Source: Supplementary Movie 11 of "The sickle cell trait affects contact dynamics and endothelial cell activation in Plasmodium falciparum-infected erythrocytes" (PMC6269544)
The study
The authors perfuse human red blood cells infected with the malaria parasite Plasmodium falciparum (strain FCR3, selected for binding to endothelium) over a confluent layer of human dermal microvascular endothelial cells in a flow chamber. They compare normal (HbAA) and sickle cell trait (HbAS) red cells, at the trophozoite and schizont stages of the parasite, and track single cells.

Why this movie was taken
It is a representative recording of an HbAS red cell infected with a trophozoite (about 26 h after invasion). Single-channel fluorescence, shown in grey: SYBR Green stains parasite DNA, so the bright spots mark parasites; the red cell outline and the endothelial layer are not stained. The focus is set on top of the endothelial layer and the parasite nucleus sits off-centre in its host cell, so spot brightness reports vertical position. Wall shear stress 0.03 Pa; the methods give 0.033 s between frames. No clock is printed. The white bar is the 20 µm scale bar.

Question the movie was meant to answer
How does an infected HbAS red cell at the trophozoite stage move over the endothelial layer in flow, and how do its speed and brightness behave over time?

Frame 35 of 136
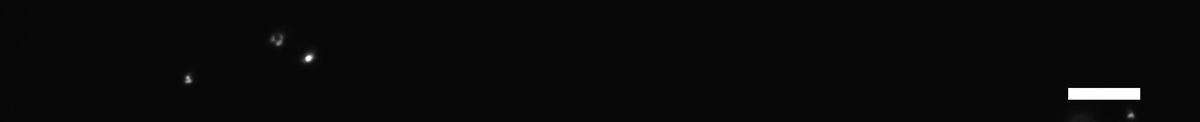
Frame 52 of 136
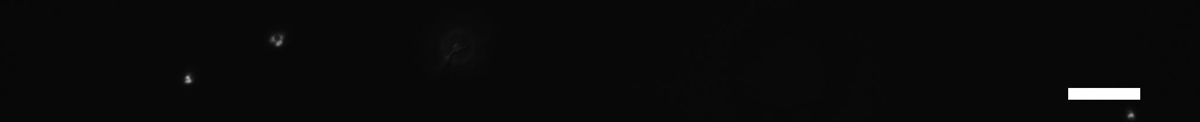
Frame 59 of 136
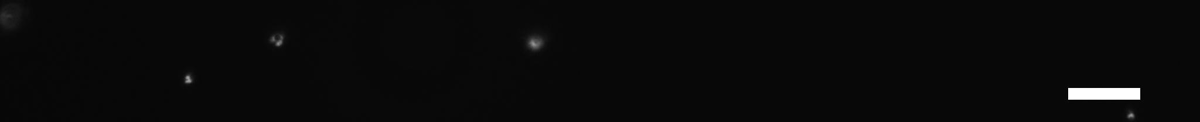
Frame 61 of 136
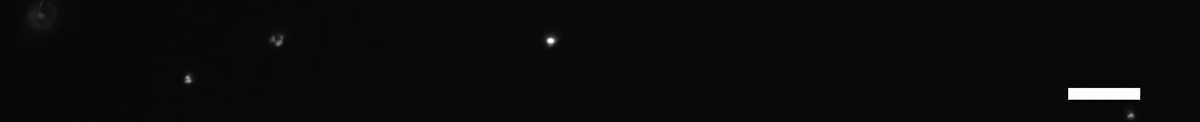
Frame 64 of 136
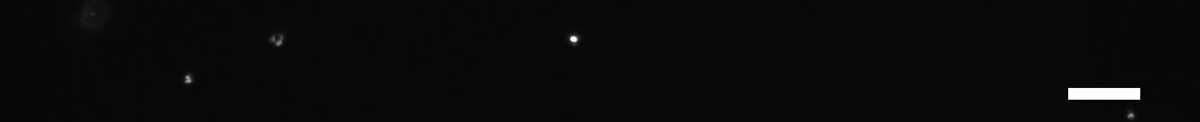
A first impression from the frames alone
The cell changes lane for good after passing the second bound cell. The notes describe a 3 µm sideways swing and return, but the whole track shows a lasting shift. By my rough reading of the sheets, the cell moves about 7 µm sideways over the next ~80 µm (frames 31 to 62), toward the bound cell's side, until it travels almost directly in line behind that cell. Afterwards it drifts only about 3 µm in the next ~165 µm. The higher defocused cell drifts sideways by a similar small slope throughout, which probably shows the flow's angle to the field. The excess shift is about 4-6 µm. A rigid, symmetric body passing an obstacle in slow viscous flow should return to its original lane, so a lasting shift suggests contact or a transient bond on one side, the tilted disc steering sideways, or a slope between endothelial cells. A parasite moving from one side of its host cell to the other could add a few µm.

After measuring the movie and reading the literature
Flipping infected cell drifts sideways after bound cell
In one recording, a malaria-infected red cell is pushed aside by a stuck cell and swings back to its lane, then drifts about 3-4 µm across the flow further downstream; this drift is larger than in three of four comparison cells and smaller than in the fourth, and its cause is untested.

The test that would settle the cause could not be run: no other near-wall cell crosses the same place without the bound cell, and neither red-cell membranes nor endothelium are stained. What follows concerns one cell.

A flipping infected red cell passes between two stuck infected cells. The first reader proposed that passing the second moves it to a new lane for good. The displacement is real: 7.3 µm sideways over 80 µm of travel (frames 31-62), then nearly straight. Two corrections shrink it. One higher passing cell suggests that flow is inclined by about 1.8-2.5 µm per 100 µm. And frame 31 is a poor start, because the cell is then pushed aside: it swings 2.5 µm away from the second stuck cell and 2.8 µm back, and frames 22 and 36 differ by only 0.25 µm, though at different flip phases.

With the parasite near the wall, the lasting excess is 3.5-4.2 µm from frame 16 to 64, of which 0.4-0.7 is present by frame 39. The rest builds up further downstream and then holds, with slight reversal. The parasite-up phase is less favourable to this reading: frames 28-73 give 5.0-5.6 µm, from a baseline already inside the deflection.

Is this unusual? About a straight line the main cell ranges over 4.8 µm; Movies 1, 9 and 12 give 3.2, 3.0 and 2.8, and Movie 3, the only other sickle-trait trophozoite opened, gives 7.8. So wander is common (4 of 4), but this cell wanders more than 3 of 4. Movie 12's cell, a schizont, shifts about 3 µm away from any visible stuck cell. Movie 3's cell swings about 7 µm around a stuck cell and mostly returns, so a lasting shift after passage repeats in 0 of 1. In Movie 5 a cell seems to ease back behind a stuck cell before stopping, but tracking failed there.

My preferred explanation, about 55%, is an almost reversible deflection followed by independent wander on an uneven or patchily adhesive layer. The second half is inference; fixed line-like features near the drift are only suggestive. Disc steering looked attractive within this movie (rho 0.70, n=5, p=0.19) but fails over 27 flips. Parasite movement within its host is not excluded.

The paper plots only this cell's speed and amplitude; its simulated footprints meander without lasting shift. Rolling cells displaced sideways by adhesive patterns are known. What remains new is one small measured shift without a tested cause.

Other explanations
A. Passing bound cell 2 causes the lasting shift, directly or by re-orienting the disc (about 15%). For: the drift follows the passage and ends near that cell's row; dim-phase excess 28-73 is 5.0-5.6 µm. Against: lane equal before and after (frames 22-36); most bright-phase excess comes later (39-64). Needed test (same place without the bound cell) not possible.
B. Tilted disc steers (about 10%). For: spot axis turns from about +50° (14-20) to about -20° (81-114) as drift stops; within the main movie rho = 0.70, but n = 5, p = 0.19. Against: 27 flips in 5 movies, rho = 0.10, p = 0.62; without the main movie -0.03, p = 0.90; Movie 3 gives -0.50.
C. Parasite changes side in its host (about 10% as main cause; likely contributes). For: spot rotates. Against: 3-4 µm needs a large part of the host width. Untested: no membrane label.
D. Flow angle or local bend of streamlines (about 7%). The angle explains roughly a quarter to under half of the raw shift. The one reference cell shows no similar bend but is higher and later.
E. Tracking or file artefact (about 3%).

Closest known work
Nearest: PMC3110418 (opened, passages): HL60 cells rolling on tilted P-selectin stripes are displaced sideways along adhesive edges. Same: adhesion takes a rolling cell off the flow line. Differs: leukocyte line, engineered pattern. PMC6269544 (opened, source): simulated footprints meander, no lasting shift, no neighbour. PMC7066226 (opened, passages): trajectories of infected cells on CD36 cells; the passages use counts and distance, not sideways shift. PMC3665641 (opened, word search only): no hit on lateral motion. PMC3281875 and PMC4213443: search-result abstracts only (flow around adherent cells; post arrays displacing blood cells).
Left as new: only a single measured sideways shift of an infected cell on endothelium, without a tested cause.

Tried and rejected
Shift made at the contact: not supported, lane equal within about 0.6 µm, though flip phases differ. Disc steering: no correlation over 27 flips. Apparent second cell taking the same bend in Movie 3: rejected, frames 70, 72, 73, 77 and others exactly duplicate earlier frames, so that file has misplaced frames; they were removed before analysis, and Movie 3 was tracked by brightness peak rather than centroid. Movie 5: tracker jumps to the bound cell after about frame 100; by eye the cell passes, eases about 2 µm back toward the bound cell's row and then stops, which mildly favours rival A or wake capture but was not measured. Bottom-edge cell of the main movie is cropped, so unusable for flow angle.

